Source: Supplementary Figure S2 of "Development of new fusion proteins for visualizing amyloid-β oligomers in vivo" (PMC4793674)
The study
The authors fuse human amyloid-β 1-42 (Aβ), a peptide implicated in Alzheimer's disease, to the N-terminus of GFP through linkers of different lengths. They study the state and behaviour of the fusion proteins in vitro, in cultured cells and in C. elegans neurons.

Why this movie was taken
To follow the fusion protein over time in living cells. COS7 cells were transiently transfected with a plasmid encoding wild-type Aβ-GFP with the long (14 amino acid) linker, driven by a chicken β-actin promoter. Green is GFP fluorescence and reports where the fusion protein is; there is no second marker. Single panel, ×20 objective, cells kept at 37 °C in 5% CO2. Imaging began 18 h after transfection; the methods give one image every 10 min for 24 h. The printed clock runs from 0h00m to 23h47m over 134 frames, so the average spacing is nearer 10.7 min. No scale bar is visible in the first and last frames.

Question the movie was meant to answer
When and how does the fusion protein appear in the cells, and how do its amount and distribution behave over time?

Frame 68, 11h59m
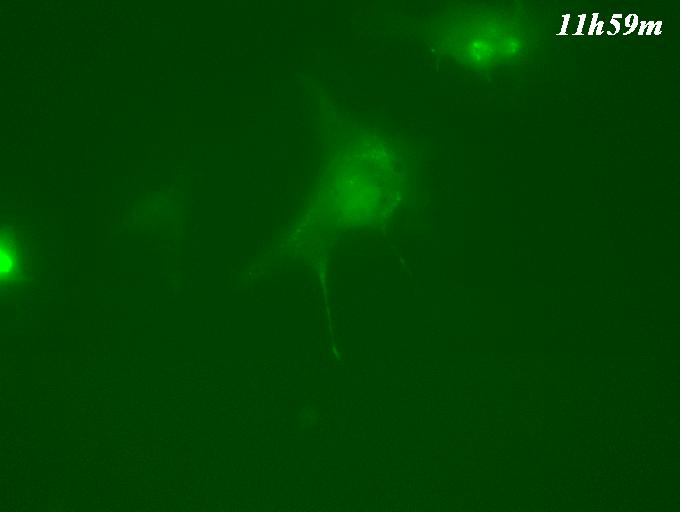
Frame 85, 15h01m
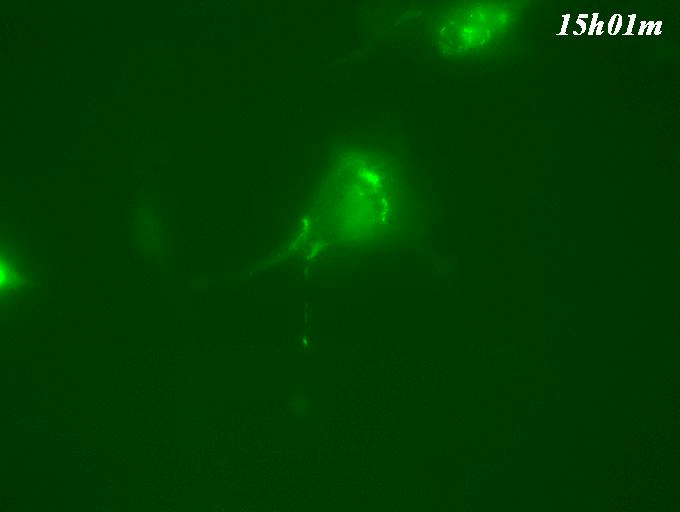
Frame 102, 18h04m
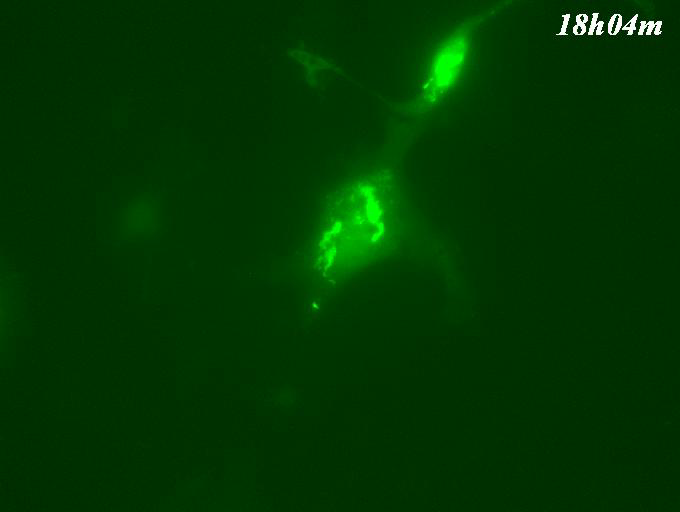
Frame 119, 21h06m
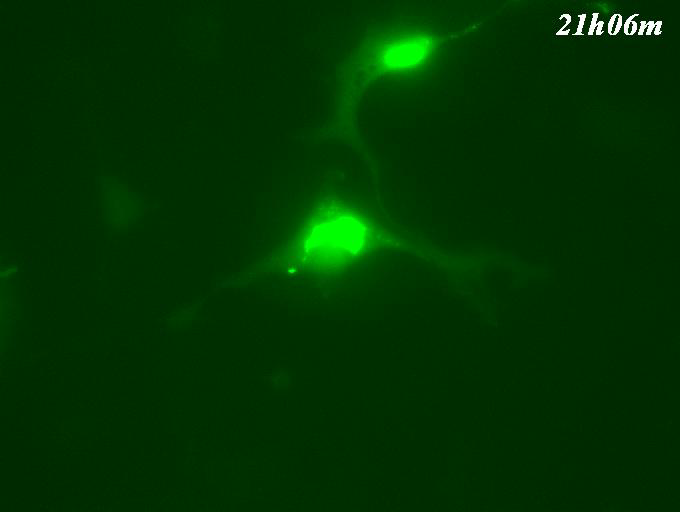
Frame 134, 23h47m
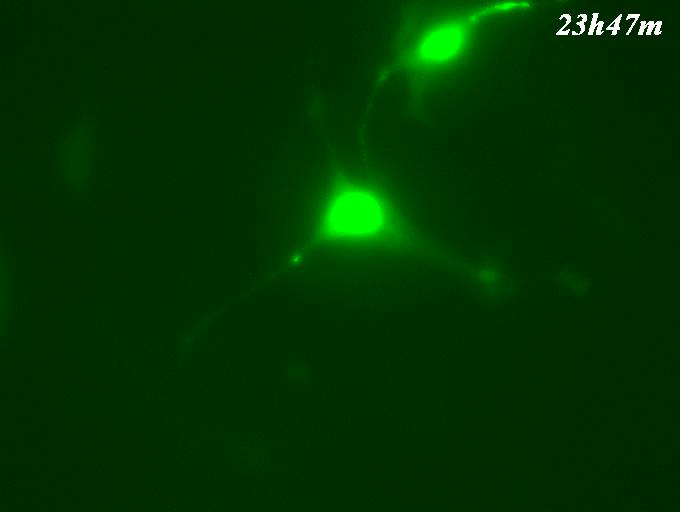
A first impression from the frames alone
Aβ-GFP deposits grow at two separate sites for about 8 h before becoming one mass. Seen: at 11h59 puncta lie both at the rim near the rounded region and along the lower arm. Each set brightens where it is, becoming a band on opposite flanks of the smooth region. The bands bridge only around 19h40 and fill in by 21h06. Established knowledge: in a classical aggresome, small aggregates travel along microtubules to one pericentrosomal site. Inference: two long-lived territories, one starting at the root of cell processes, suggest local growth or local trapping first. The late joining may come from withdrawal of the arm and contraction of the body, not only from continuous dynein delivery.

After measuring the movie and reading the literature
Several Aβ-GFP deposits converge into one mass
In one monkey kidney cell, a green-tagged Alzheimer's peptide built up for hours in several separate patches on both sides of the likely nucleus, and these drew steadily closer until they looked like one mass.

What drives the deposits together is untested: the movie has no nuclear, centrosomal or microtubule marker, no z, and one frame per 10.7 min. The one test I could run did not support process retraction as the driver.

In this COS7 cell, Aβ-GFP does not collect first at one place. Once the cell is in focus, deposits lie on both sides of the smooth, nucleus-like region: a patch and an arc on its right flank, and two strips at the roots of the lower-left arm and tail. In this 1 of 1 cell measured, both sets brighten together. Local contrast rises from 6,611 to 16,299 on the left and from 10,078 to 25,358 on the right over frames 75-90, at a steady ratio of 0.63-0.66. Neither drains into the other, so a shared, rising supply is the simplest reading.

The first reader's picture needs three changes. There are at least four main deposits, which merge in steps: the right pair by about frame 99, the left pair by about 103, the two groups at 111-113, about 19h40 to 20h00. The space between is not empty: a small cluster sits there from the first sharp frames, where the bridge later forms. And the bands do not stay put. Their separation falls from 109 px at frame 75 to 53 at 102 and 44 at 112; the right set stays 25-38 px from the smooth region's centre while the left closes from 79 to 23 px.

The tail also shortens, but not in step. Over frames 75-90 the bands close to about 0.66 of their distance while tail tip to left band falls only to about 0.88, and short-term changes correlate negatively (-0.53, p 0.075; partly built in, because both share one position). Slow microtubule-based gathering or general compaction remain possible.

The onset at 11h59 is unsafe because focus sharpens at frames 65-67. The final fill-in is partly glare and clipping. A single shell seen in projection is unlikely early but possible later.

The neighbour also goes from 5-8 clumps to one dominant mass by frame 97: 2 of 2 resolvable cells for merging, but 1 of 2 for the two-flank layout. No other movie exists.

The paper says only that the protein gradually aggregated, though Fig. 1 shows several aggregates per fixed cell. Dispersed aggregates that coalesce into a juxtanuclear mass are known, closest in live COS-7 cells with an EB1 mutant, also for polyQ and Aβ42. This is a clear example of a known kind; only the hours of parallel growth in one cell are left as new.

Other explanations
(a) Microtubule-driven aggresome assembly with slow inward gathering of already large deposits (a specific form of the favoured explanation; perhaps 45% as its driver). For: the left set closes on the smooth region while the right set stays 25-38 px from it, and closes faster than the tail shortens early. Against: no stream of puncta seen, but about 0.1 µm/s traffic as in a check would be invisible at 10.7 min spacing. No microtubule test.
(b) Process retraction and cell compaction carrying deposits passively (perhaps 30% as driver). For: tail and bands both shorten over frames 75-102. Against: different timing and negative short-term correlation.
(c) One continuous shell over or under the nucleus from the start, seen as two bands (about 10%). For: rim puncta, the intermediate cluster and widefield imaging without z. Against: at frame 75 the left strips lie out on the process and the joining level is only 98. It may hold later. 
(d) Focus artefact: explains the sudden onset at frames 65-67, not later hours of growth. 
(e) Clipping and glare make the final 'fill-in': partly true; clipped pixels 117 at frame 100, 663 at 112, 923 at 120, so the last mass may hide gaps. 
(f) Mitochondria, Golgi or ER: authors report no co-localisation, data not shown.

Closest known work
Nearest: PMC1090566 (passages opened): EB1-ΔN2-GFP in live COS-7 cells; peripheral aggregates move to and join perinuclear aggregates, with coalescence of cytoplasmic aggregates before transport after nocodazole wash-out. Same cell type and endpoint; differs in protein, minutes rather than hours, and microtubule dependence tested. Left as new: only the hours-long parallel growth of two flank groups for wild-type Aβ-GFP, in one cell.
PMC6322900 (opened): polyQ-GFP clusters form throughout HEK cytosol and coalesce into aggresomes, with growth largely by diffusion.
PMC6364760 (opened): mCherry-Aβ42 in HEK cells; for the E22G mutant, dispersed oligomers, fibrils, bundles and clusters, then a perinuclear aggresome. Same peptide family; snapshots over days, no tracked fusion.
PMC1750924 (opened): huntingtin cells may hold several inclusions instead of one aggresome.
PMC9033585 (opened): several inclusions when centrosomes are not functional.
PMC4515555 (opened by keyword): Aβ42-GFP aggregates; no live fusion series in the passages returned.
PMC5144149 (opened): Cav1-GFP aggresomes in COS-7.

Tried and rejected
Retraction as cause: unequal shrinkage early and negative short-term correlation, so I dropped it from the favoured account. Lagged correlations of the same series ranged from -0.34 to +0.45 on very few intervals and are not interpretable. Automatic tracking of the smooth region's centre was noisy (up to 16 px along y from the hand placement), so those distances rest on manual points. Body area at a fixed threshold rose from 6,873 to 10,931 px (frames 69-110) because the cell brightens; it cannot show contraction, and gives no evidence for it. The rise of the glare-included left/right ratio after frame 85 is biased by clipping. Left/right seeds were set by hand; frames 69-72 are unreliable. First appearance cannot be dated through the focus change. No pixel size, so no speeds in µm.

